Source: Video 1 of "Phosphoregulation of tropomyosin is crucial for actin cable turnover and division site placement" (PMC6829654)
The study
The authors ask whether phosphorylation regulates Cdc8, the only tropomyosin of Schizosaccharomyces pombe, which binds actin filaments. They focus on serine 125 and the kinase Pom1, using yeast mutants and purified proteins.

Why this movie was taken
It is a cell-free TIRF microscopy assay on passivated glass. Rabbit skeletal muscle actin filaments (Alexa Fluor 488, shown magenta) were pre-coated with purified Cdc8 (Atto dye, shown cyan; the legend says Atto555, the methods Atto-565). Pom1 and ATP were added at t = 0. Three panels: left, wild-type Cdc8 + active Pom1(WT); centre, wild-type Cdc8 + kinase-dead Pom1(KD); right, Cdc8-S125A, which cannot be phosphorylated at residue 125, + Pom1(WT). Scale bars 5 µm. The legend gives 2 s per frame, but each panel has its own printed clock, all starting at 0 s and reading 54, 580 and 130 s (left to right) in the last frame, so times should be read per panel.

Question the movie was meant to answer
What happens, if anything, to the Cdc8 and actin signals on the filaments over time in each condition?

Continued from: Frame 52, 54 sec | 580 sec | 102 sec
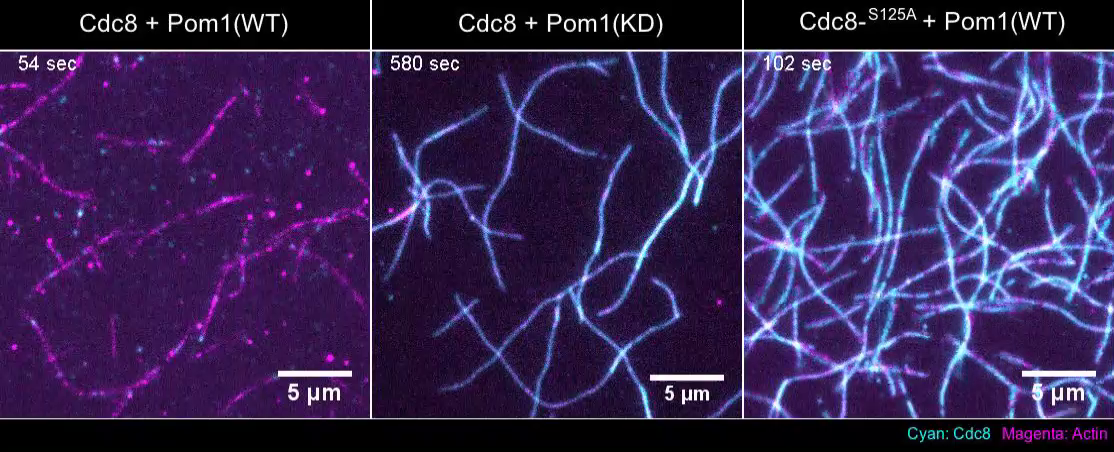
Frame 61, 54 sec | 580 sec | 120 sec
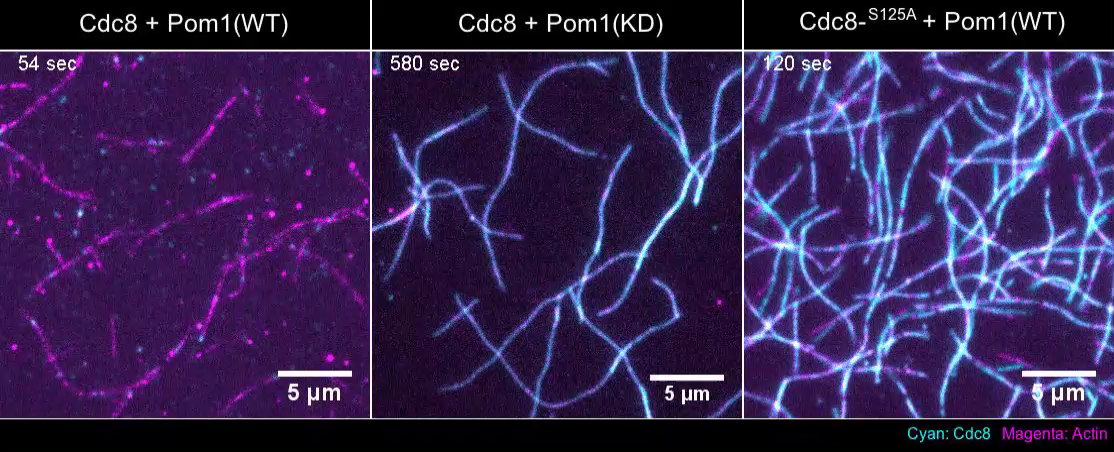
S125A Cdc8 still coats the network at 120 s, more than twice the time in which active Pom1 reduced wild type to traces, so the result does not change. Without serine 125, the kinase causes no visible net loss, even from mobile filaments and their ends.

The filaments keep fluctuating without joining up stably. The freed filament leans left at 108 s and is upright again from 112 s. To its right, a short filament bends its upper end toward a bright crossing at 104, 108 and 114 s, but stands away from it at 112, 116 and 120 s. Such reversible encounters fit thermal motion with no crosslinker listed. A small filament low in the network also pivots; by 120 s its Cdc8 and actin signals lie side by side, which is probably movement between channel exposures rather than detachment.

The long upright filaments keep the gap between their upper and lower stretches that they already had in the first half minute, so it is not new damage. One of them gains a narrow notch where Cdc8 thins and some actin remains; it stays a single spot and does not spread, unlike the clearing of wild-type cables. The other panels remain held.

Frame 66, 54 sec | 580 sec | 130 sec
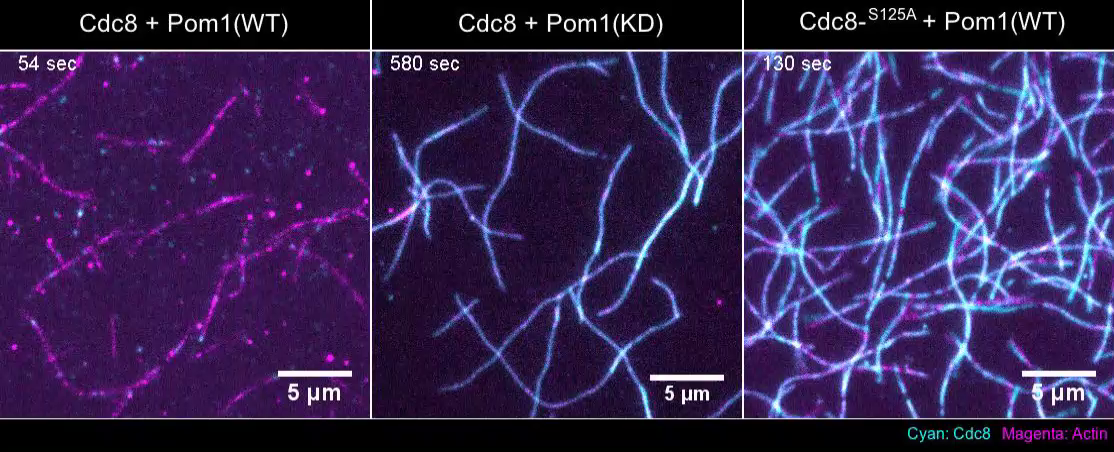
S125A Cdc8 remains on actin to the end of its record at 130 s, about 2.4 times as long as active Pom1 took to reduce wild type to traces, with its signal along actin within a few per cent of the start. The only clear changes are bending movements. The freed filament is nearly upright at 122 s, shows its actin and Cdc8 side by side at 126 s, and leans right by 128 to 130 s. A loose end beside the lower crossing likewise splits into parallel actin and Cdc8 images at 130 s, which fits movement between channel exposures rather than detachment, since Cdc8 is still there along a similar length.

Taken together, wild-type Cdc8 leaves actin only with active Pom1, while the remaining actin stays filamentous. The simplest explanation is that phosphorylation of serine 125 weakens Cdc8's hold, perhaps at actin contacts or end-to-end joins; the movie cannot say which. Phosphorylation is inferred, not measured here, and S125A might also bind more tightly by itself. Later work supports the direct reading: Cdc8 made with phosphoserine at position 125 failed to bind actin until a phosphatase was added (PMC7411518). In cells, such control could release Cdc8 without first dismantling actin.

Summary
Cdc8 dimers bind actin cooperatively, joining end to end into cables. All three sets of filaments carried Cdc8 at 0 s, along about nine-tenths of the actin in the active-Pom1 reaction and nearly all of it in the others. With active Pom1, loss began without visible delay: Cdc8 signal on actin was down by about a tenth at 2 s, a fifth at 4 s and 40% at 8 s. Cables broke into remnants that shortened or faded in place, most actin was nearly bare by 22 to 30 s, and only traces remained by 48 to 54 s. The remaining actin stayed filamentous, though by 54 s a third to a half of its starting length was no longer visible, as pieces swung, dimmed or left view.

With kinase-dead Pom1, wild-type Cdc8 stayed on actin to 580 s while more coated filaments settled onto the glass. S125A Cdc8 faced active Pom1 yet kept its signal to 130 s, even as filaments bent and contacts parted. The simplest mechanism is that phosphorylation of serine 125 weakens Cdc8's contacts with actin or its neighbours, and cooperativity then turns local loss into clearance of whole stretches.

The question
Active Pom1 removes wild-type Cdc8 while actin remains: compare 0, 8 to 10, 30 and 54 s. Kinase-dead Pom1 causes no visible net loss (0 to 580 s), nor does active Pom1 acting on S125A (0 to 130 s). The movie answers the question clearly for these fields. S125A, imaged at the same interval for longer, argues against bleaching, and so does a remnant in the active-Pom1 field that kept over four-fifths of its Cdc8 signal from 16 to 54 s. That phosphorylation of serine 125 causes the release is only partly shown here, because phosphorylation was not measured and S125A might bind more tightly by itself; later work found that Cdc8 carrying phosphoserine 125 does not bind actin until dephosphorylated (PMC7411518). Starting coverage and filament density differ, and one field per condition gives no measure of variability.

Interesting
1. Cdc8 leaves in segments. One run on the low diagonal filament shortened from about 2 µm at 10 s to 0.8 µm at 30 s while its middle lost much less signal, which points to loss from cable ends; a central run mostly dimmed in place, so loss within runs probably occurs too. I am moderately sure, because sway blurs the edges. Kymographs of well-anchored filaments, with single-molecule Cdc8, would separate the two.

2. A compact remnant survives to 54 s, and a Cdc8-rich rod to 52 s, going dark at 48 s when it left the TIRF layer. They may be incompletely phosphorylated, unusually well joined or, for the remnant, stuck to glass; I have low confidence in any one. Varying Pom1 dose and surface treatment, with a phospho-specific stain, would help.

3. Visible actin falls as Cdc8 leaves, but not with S125A over a longer time. Bare filaments may be lost, or may lift off the glass, dim or drift away; several apparent breaks were separate filaments that had lain end to end, and contacts also part with S125A bound. I am fairly sure of the fall but not its cause. Sparse, firmly anchored filaments, with a mock-treated bare-actin control, would test it. In the study's companion cofilin movie, filaments with the phosphomimetic S125E fragment more than those with wild-type Cdc8, so Cdc8 release could expose actin to severing.

